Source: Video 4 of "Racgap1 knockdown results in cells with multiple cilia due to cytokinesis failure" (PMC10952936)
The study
The authors re-analysed a whole-genome siRNA screen for genes that affect the number of primary cilia per cell, and followed up Racgap1, which encodes a component of the centralspindlin complex, by knocking it down with siRNA in cultured mouse and human cells.

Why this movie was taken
It belongs to a set of four live recordings of mouse kidney collecting duct cells (mIMCD3) treated with Racgap1 siRNA or scrambled control siRNA. One line expresses LifeAct-GFP (F-actin), the other the serotonin receptor 5-HT6-GFP, which marks the ciliary membrane. The file has no descriptive caption; from the video order and the look of the frames it is most likely the 5-HT6-GFP line with Racgap1 siRNA, but marker and treatment are not confirmed. Single greyscale panel, GFP fluorescence. Imaging was on a Nikon Biostation at 37°C, one image every 5 min for up to 24 h; this file has 57 frames, and the part of the recording it covers is not stated. No clock or scale bar is visible.

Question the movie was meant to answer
How do the cells and their GFP-marked structures behave over time under this siRNA treatment?

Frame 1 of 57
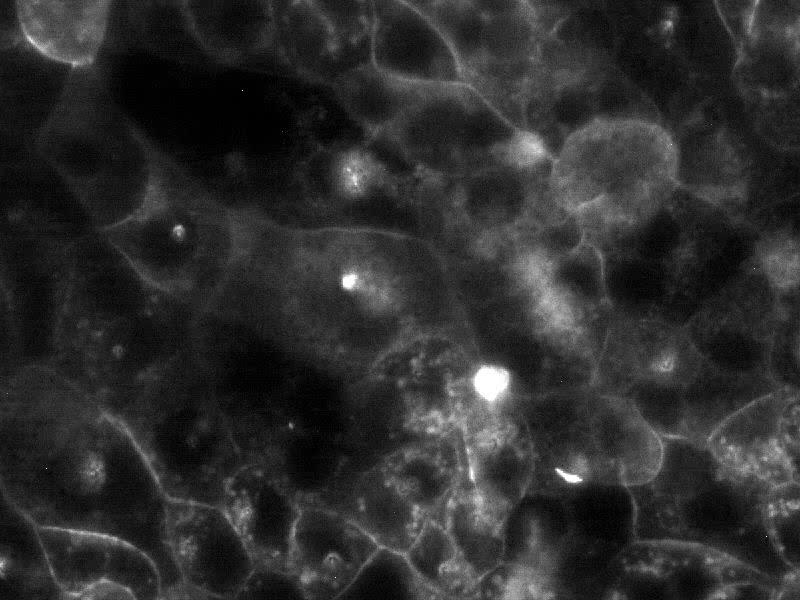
These kidney collecting duct cells form a packed epithelial sheet, in which a quiescent cell normally carries one primary cilium, a membrane-covered microtubule rod built on the mother centriole. The 5-HT6 receptor, if that is the GFP fusion here, concentrates in the ciliary membrane, but overexpressed receptor also reaches the plasma membrane and the secretory and endocytic compartments. Racgap1 pairs with the kinesin KIF23 as centralspindlin, which bundles the central spindle and, through Ect2, activates RhoA to drive the cytokinetic furrow. In other cells its loss leaves binucleate cells with extra centrosomes, so the experiment can ask whether failed division and altered cilium number are linked.

The sheet is largely intact, with GFP tracing cell-cell borders and granular pools that are probably Golgi and endosomes around dark, nucleus-like areas. Expression varies widely between cells. One short, curved, intensely labelled rod looks like a cilium lying on its side; compact bright spots over several other cells could be cilia seen end-on or vesicle clusters. The largest, saturated round body is too bulky for a cilium and may be an aggregate or cell debris. A few cells are rounded, perhaps entering mitosis or detaching, and a single frame cannot decide which.

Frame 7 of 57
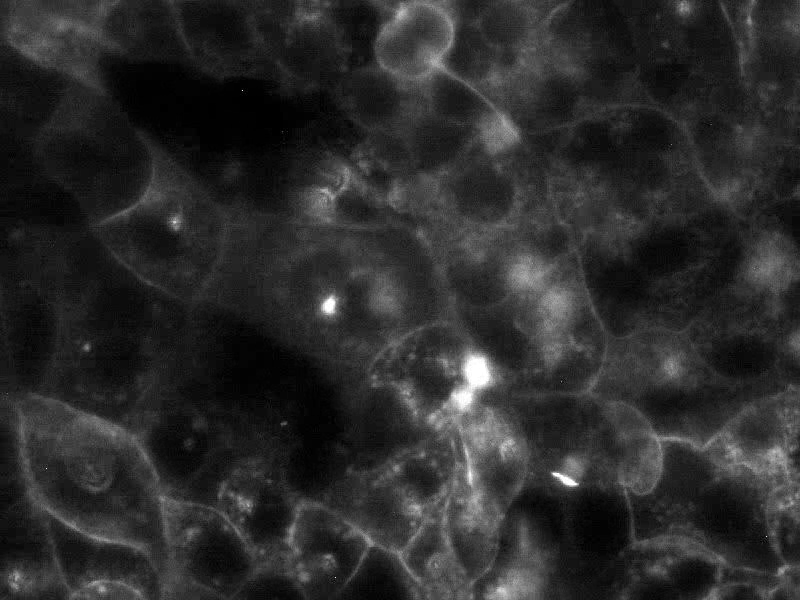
The sheet is remodelling cell by cell: over about 30 min, some cells give up their rounded shape while others take it on. The large rounded cell to the upper right flattens back among its neighbours within 10 to 15 min, and the one at the upper left follows later. So these two were neither entering mitosis nor detaching, as I had suggested; post-mitotic respreading is possible, but no division was seen. A polygonal cell near the top rounds up over roughly 20 min, tethered by a thin membrane strand, probably through RhoA-driven cortical contraction. It now has a notch that could be an early furrow or just lobing. The lens-shaped cell at the lower left is drawing in its margins and may be next.

The curved rod persists with only small shifts, as expected of a stable cilium. The saturated body elongates and gains a smaller partner, which fits fragmenting debris or an aggregate better than a cilium.

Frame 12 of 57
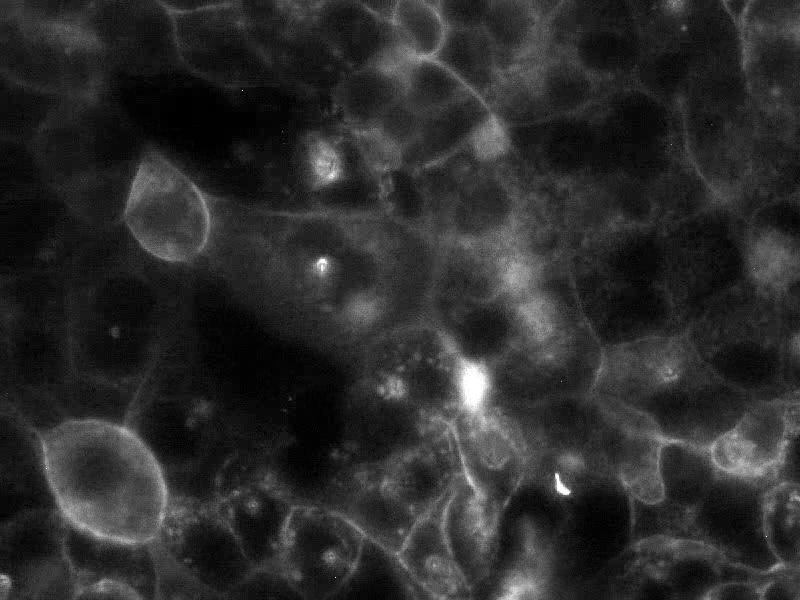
Two more cells round up, and mitotic entry is now the likeliest reason. The lens-shaped cell at the lower left swells into a smooth ovoid within about 10 min and stays that way; the cell above it, next to the broad central cell, follows 5 to 10 min later. The lens-shaped cell loses its central GFP pool as it rounds, as expected if Golgi or endosomal membrane disperses (or simply leaves focus). The cell above it instead loses a compact bright spot, probably a cilium seen end-on, within one 5-min interval and before it contracts to an ovoid. In serum-stimulated IMCD3 cells, cilia are mostly lost by rapid shedding rather than slow resorption (PMC6699714), which would fit. Thin strands by both cells are probably retraction fibres, which hold mitotic cells to their old attachments.

In the top cell, the notch deepens within 5 min into a constriction between two lobes, which then shrink and spread into new borders. This favours furrowing over simple lobing. If Racgap1 is depleted here, enough activity may remain to start a furrow, but abscission or later regression cannot be judged.

The curved rod bends yet persists, consistent with a flexible cilium. The saturated body and its partner appear to merge again, which weakens my fragmentation reading.

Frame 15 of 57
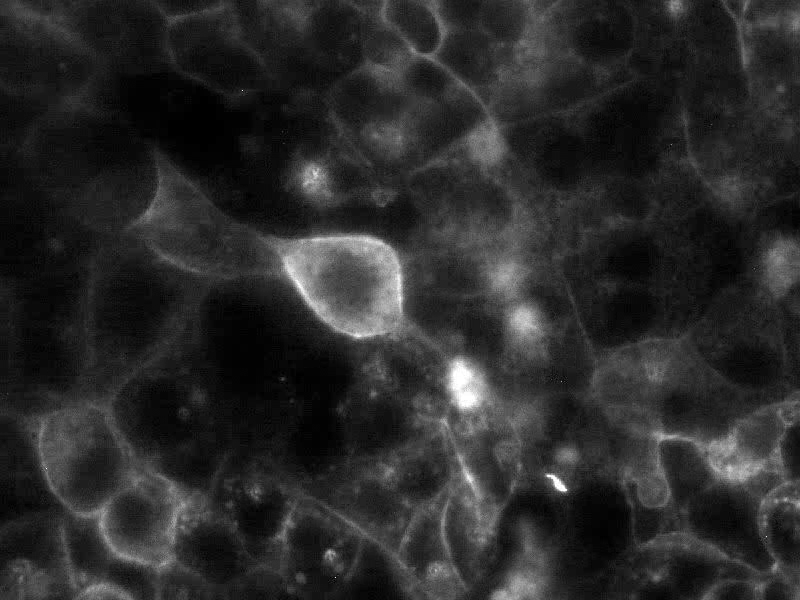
The lower-left cell divides, confirming that its rounding was mitotic. It is still a single ovoid at first, then a deep cleft splits it into two lobes within one 5-min interval, and 5 min later two smaller cells lie side by side, beginning to spread. Fast ingression like this needs a contractile ring, so if Racgap1 is depleted, this cell probably keeps enough to drive it, though abscission remains unseen.

The upper-left cell instead flattens over 10 min without a visible furrow, after about 20 min of rounding. It had already lost its compact spot before it rounded, so a mitosis that ended without cytokinesis is as likely as a transient contraction.

The broad central cell beside it now rounds up in the same order. Its intense spot, possibly a cilium seen end-on, fades within 5 min, before its margins pull in; its diffuse GFP pool disperses next. That order fits cilium resorption or shedding before mitosis, though focus could contribute. Its membrane signal brightens, probably because the same receptor is packed into a smaller, thicker cell.

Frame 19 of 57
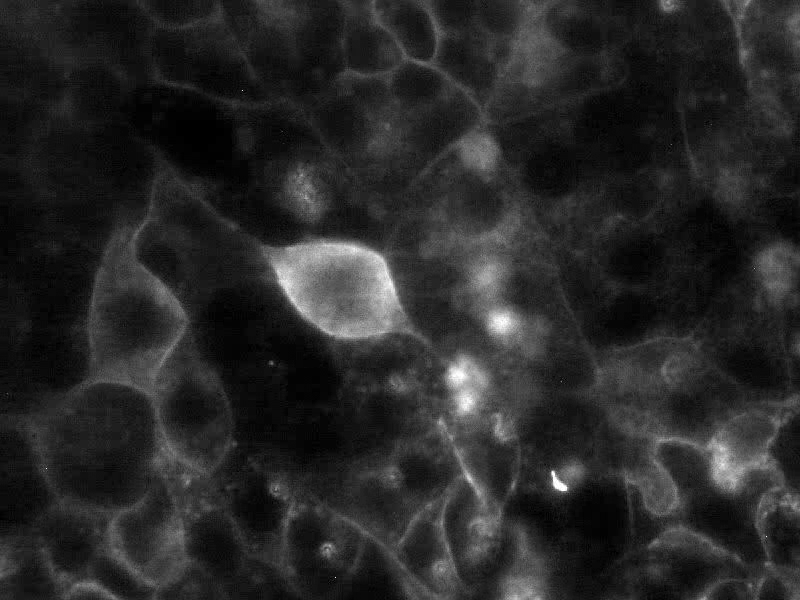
The two lower-left daughters re-enter the sheet as separate cells, which supports completed furrowing. The upper one spreads over about 10 to 15 min into a broad, dim cell around a large dark interior, as expected when adhesions reform and membrane receptor thins over a larger area. The lower one becomes more angular. The border between them persists, so the furrow has not visibly regressed, although a fine intercellular bridge could remain unseen.

Two neighbours start to contract. Above the daughters, a previously dim, broad cell narrows into a tall, pointed shape and its membrane brightens; by the end of the interval a smaller cell below it, beside the upper daughter, also draws into an ovoid. These could be further mitotic roundings, or cells pulled by the shape changes around them.

The bright central cell stays contracted for all 20 min, drawn to points where it remains attached to neighbours, with no furrow. Its dark centre gradually fills in, which could mean nuclear envelope breakdown and mixing of internal membranes, or just a thicker cell blurring its surface over the nucleus. This wait is too short to call mitotic arrest.

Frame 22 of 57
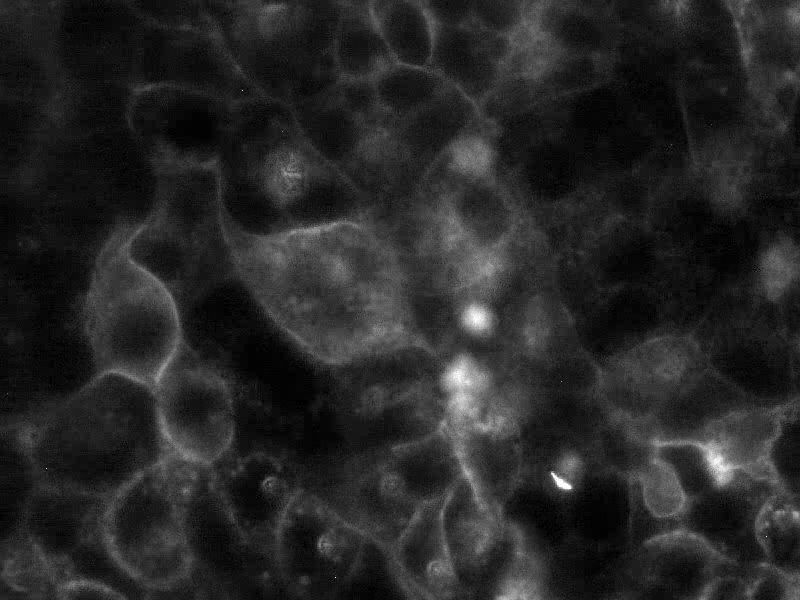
The bright central cell relaxes and respreads as a single cell. Its contracted body broadens over 15 min, mostly in one 5-min step, and its bright rim dims by almost half, as expected when the same membrane receptor is spread over a larger, thinner cell. No furrow appears at any point. Patchy internal GFP returns, probably as Golgi and endosomes resettle, but its earlier bright central spot does not clearly return.

Two explanations remain: a transient RhoA-driven contraction, or mitotic exit without cytokinesis. The second is the defect expected if centralspindlin is lost. The contraction lasted about 30 min, close to the time the lower-left cell took from rounding to cleavage, which fits mitosis better than a brief pulse. Without a nuclear marker, I cannot tell whether this cell is binucleate. Prolonged mitotic arrest is now ruled out.

At the left, the tall cell swells into a smooth, bright ovoid and the small cell below it becomes nearly round, so both may be in mitosis. The upper-left cell, lying between the tall cell and the central cell, widens its pointed tip into a blunt edge. It shows two dark, nucleus-like areas, a hint that it too failed to divide, though vacuoles or overlap could look the same. The lower daughter swells like its sister, and their border still holds.

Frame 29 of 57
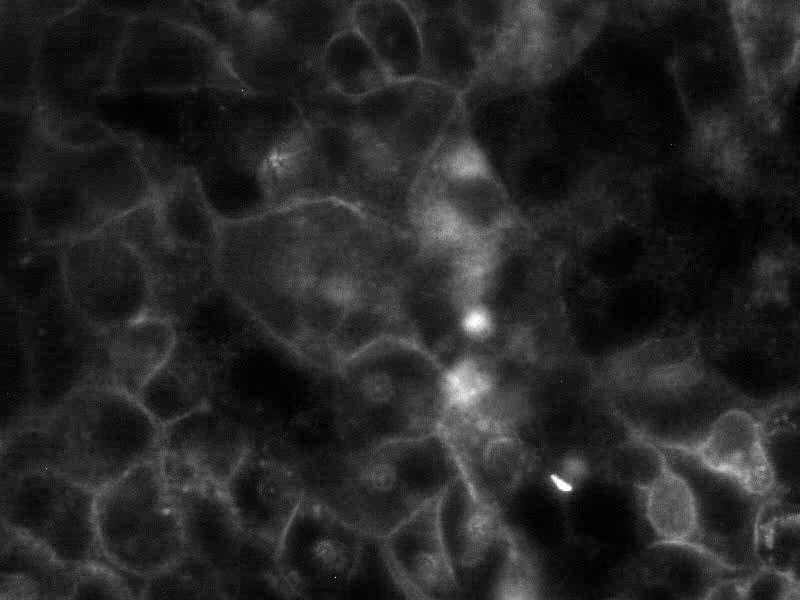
Two neighbouring cells at the left divide almost together. The tall bright cell, still one ovoid at frame 23, is split by a cross-border into two lobes 5 min later; the upper lobe spreads and dims while the smaller lower one stays compact. The small rounded cell just below it narrows to a figure-of-eight at frame 23 and is two rounded lobes, one dim and one bright, at frame 24. Its daughters flatten within 10 min, yet a border between them persists to frame 29 and ends in a bright point. Rapid cleavage is the best reading for both, so furrowing still works in these cells, though abscission remains unseen.

The central cell keeps thinning, its diffuse GFP fading as receptor spreads over more membrane. A compact pool, probably Golgi or recycling endosomes, now sits between two darker areas. That hints at two nuclei, supporting failed cytokinesis, but the dark areas shift and could be vacuoles or overlap. Its lower neighbour bulges into it, arching their shared border.

At the lower right, a bright angular cell rounds into a dome by the last frame. The rod bends sharply, then relaxes.

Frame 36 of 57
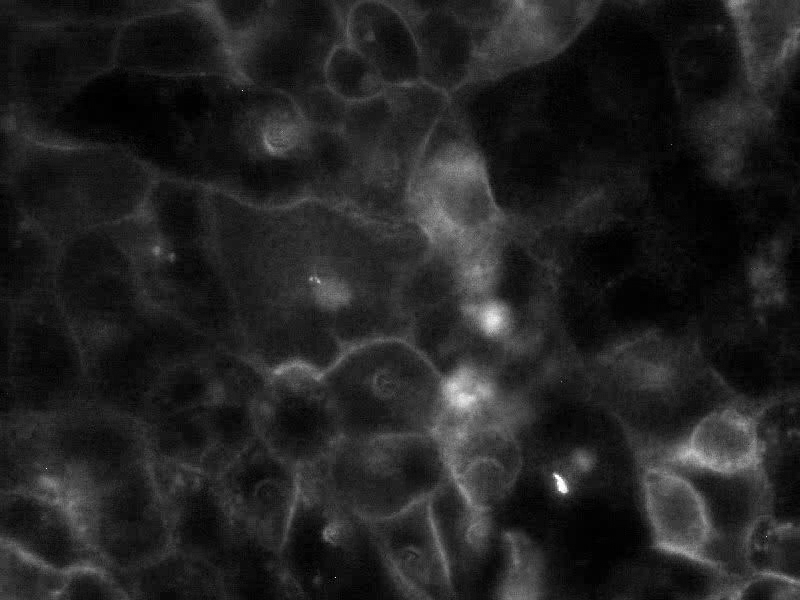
The two cells that rounded without furrowing both gain clusters of bright spots. The central cell completes its respreading; its lower-left margin advances, its diffuse GFP fades around one compact pool, and fine puncta emerge beside that pool from about frame 31. They brighten to about four, shift over the next 15 min and end as a tight cluster. At nearly the same time the upper-left cell, now the central cell's left neighbour, gains two spots where none had been since it rounded. Receptor-bearing endosomes moving toward the centrosome are possible. Several short new cilia would fit better with failed division, which leaves extra centrosomes, but no shafts are visible. In the left neighbour, dark areas lie above and below the spots, yet the upper one looks partly walled off and may belong to another cell; in the central cell no clear pair now flanks the pool.

For comparison, the cell near the top that did cleave has two separate daughters, and the larger regains only one hazy central spot.

Below the central cell, a dim cell draws into a rounded shape with a bright, bulging cap, probably by cortical contraction; mitosis is possible. At the left, the tall cell's compact lower daughter flattens within 10 to 20 min, and the border with its sister becomes too faint to judge, so late regression cannot be excluded.

The lower-right cell's dome was transient: it turned angular again before re-rounding. The rod changes curvature but persists.

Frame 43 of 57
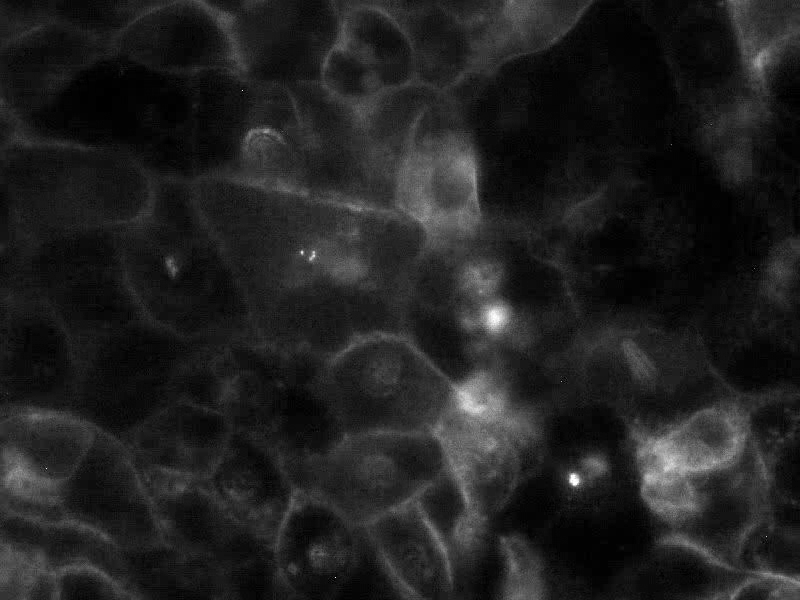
The two bright lower-right cells contract and crowd together. The upper one lengthens toward its neighbour over 15 to 20 min; then, within 5 min, the lower one draws in its far end, and by frame 43 they form a compact, lobed mass. Rapid cortical contraction after adhesions release fits best. If they are sisters, furrow regression is possible, but I have not seen them divide, and overlap would look similar.

The capped cell below the central cell flattens within about 15 min without a furrow, weakening the mitosis reading. The central cell's upper border straightens, probably under tension, while its puncta separate and regroup as about three spots, still without shafts, so endosomes remain likelier than multiple cilia.

The curved rod shortens to a saturated spot, mostly between frames 38 and 39. A cilium tilting upright explains this speed better than gradual resorption, though coiling or partial shedding remains possible.

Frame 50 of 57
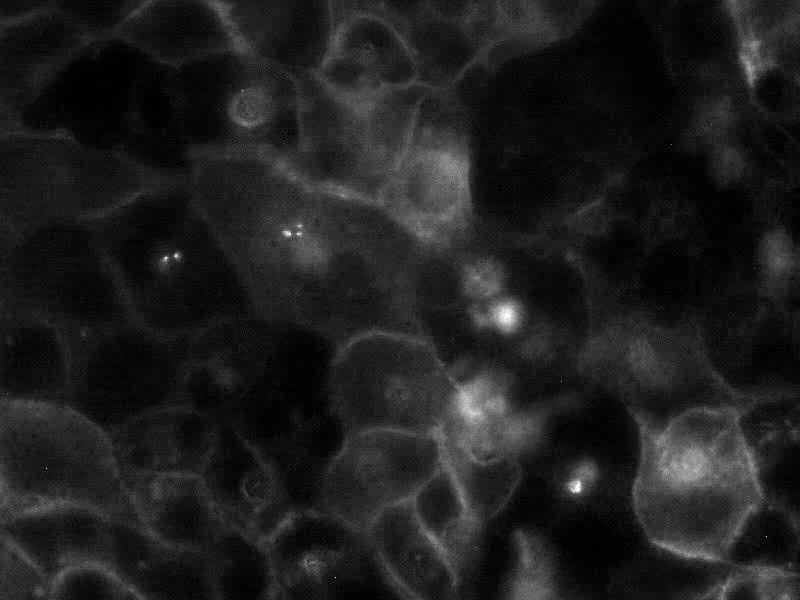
The lower-right pair stops contracting and respreads into what looks like one polygonal outline. The smaller lobe, first joined by a narrow neck, dims within about 10 min while a broad, faint margin emerges around it; the bright upper body becomes a ring inside that margin, then loses its rim within the last 5 min. Furrow regression would fit Racgap1 loss, but a bright cell flattening over a dim neighbour would look the same, and part of that outer margin was already visible at frame 43.

The curved rod reappears as a short shaft at frame 47, then curls into a hook. A tilting or coiling cilium is now favoured over resorption or shedding.

The central cell's puncta merge and separate repeatedly, ending as about four. Its left neighbour's elongated spot resolves into two. Such tethered clustering keeps endosomes possible, but I now give more weight to several cilia seen end-on, with swaying tips. Without a centriole or axoneme marker, this remains a guess.

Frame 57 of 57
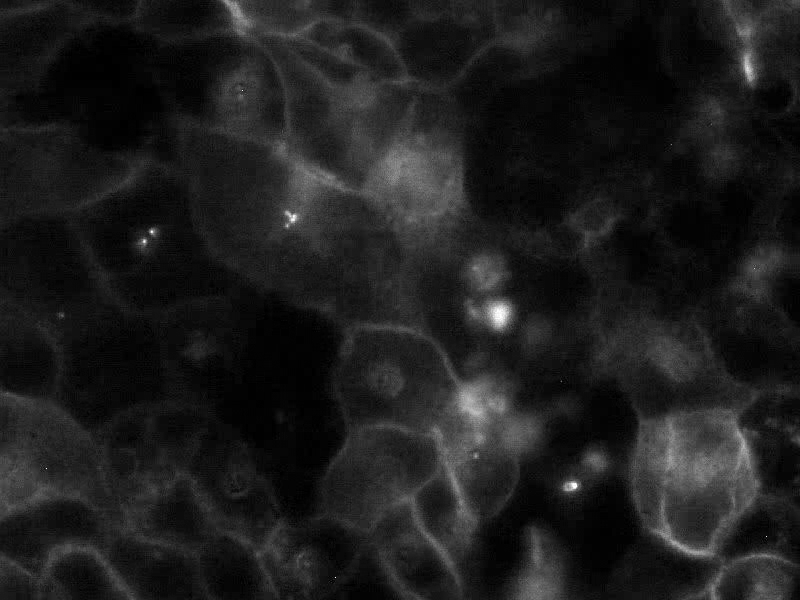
The lower-right pair first spreads, then tightens again, and overlap now explains it better than furrow regression. Over 10 to 25 min the ring's receptor signal spreads evenly through the polygonal outline, as expected when a thick cell flattens. Between frames 56 and 57, two lengthwise margins sharpen inside that outline and meet in a U, leaving dimmer flanks. One cell drawing in its edges over a neighbour fits, although membrane folding in a single cell is possible.

In the central cell, about four puncta fan out, converge into one compact, elongated spot at frames 54 and 56, then separate again within 5 min. Reversible gathering suggests persistent, tethered structures, so I still lean toward several flexible cilia; clustering endosomes remain possible. If so, extra centrosomes after this cell's furrowless rounding could explain them. The left neighbour is a second example rather than a counter-example: it is the cell that rounded and flattened without a furrow earlier, and it also keeps about two spots. Two cells are too few to establish the link.

The hooked cilium closes into a ring, appears as a short shaft at frame 53, then as a flattened loop. Such changes within 5 min fit a flexible, tilting cilium better than progressive resorption, although a swollen tip could also look ring-like.

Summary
These kidney collecting duct cells keep a connected sheet while individual cells contract, divide and respread. If the GFP is on 5-HT6, it reports ciliary, plasma and internal membranes; rounding thickens a cell and brightens its rim, and spreading dims it. In other cells, centralspindlin bundles the central spindle and helps RhoA drive the furrow.

At the stated 5 min per frame, the recording spans about 280 min. Four cells cleaved: one near the top at about 30-35 min, the lower-left cell at about 65 min, and two neighbours at the left at about 115 min. Two others, the upper-left cell (about 40-70 min) and the central cell (about 65-105 min), lost a bright spot, rounded and respread without a visible furrow. Both later gained several bright spots, from about 150 min: about four in the central cell, about two in the other. The curved rod, probably a cilium, bent and reoriented throughout. The lower-right pair contracted and spread repeatedly, probably overlapping.

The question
The movie answers this partly. Cell behaviour is clear: cells round, some cleave within one 5-min interval (frames 7-8, 13-14; two cells at 23-24), and others flatten unfurrowed (upper-left, frames 9-15; central, frames 14-22). GFP-marked structures also change. The central cell goes from one spot (frame 1) to none (frame 15) to three or four puncta (frames 34, 52, 57); the upper-left cell goes from one to none to about two. The curved rod persists.

Failed cytokinesis followed by extra cilia would fit Racgap1 loss, but I saw no confirmed binucleate cell and no separate shafts. Successful furrowing argues against a complete block, yet not against depletion: in human cells reduced to about a fifth of normal HsCyk-4 (RACGAP1), about two thirds failed cytokinesis and the rest did not (PMC2680334). Marker and treatment are unconfirmed. The companion recording that is most likely the control of this line shows the same membrane and rod signal, usually one rod or spot per cell, and cells that round and then divide; it also has one cell with a fan of short rods, so extra shafts alone do not prove an siRNA effect. Blurred central rings in many cells here may be out-of-focus cilia, which prevents a reliable count. Times are also provisional, because the clock in one companion recording advances 9 min per frame.

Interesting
1. Both cells that rounded without furrowing later carried several spots, while the larger daughter of the dividing top cell regained one hazy spot. Extra centrosomes after failed cytokinesis, each able to build a cilium, would explain this. The central cell's puncta separate, gather into one compact spot (frames 54, 56) and fan out again, so they may be cilia sharing one site, with mobile tips, or clustering endosomes. I lean toward cilia with low-to-moderate confidence, from two cells. Arl13b, acetylated tubulin, centrin and H2B labelling, with z-stacks, would decide.

2. Bright spots vanish about 5 min before rounding in the upper-left and central cells, and their 20-30 min of rounding resembles that of cells that cleaved. This makes mitosis without cytokinesis likelier than RhoA pulses for these two. The lower-right cells and the capped cell contract without that sequence and may be pulsing. A RhoA sensor, H2B-mCherry and scrambled siRNA controls would separate these.

3. The curved rod shrinks to a spot, returns as a shaft, hooks and closes into a ring or loop (about frames 38-57). Reversibility makes a flexible, tilting cilium likely, with bending driven by medium movement, the cell beneath or forces inside the cilium. Fast z-stacks with a basal body marker, under controlled flow and with actin inhibitors, would test this.

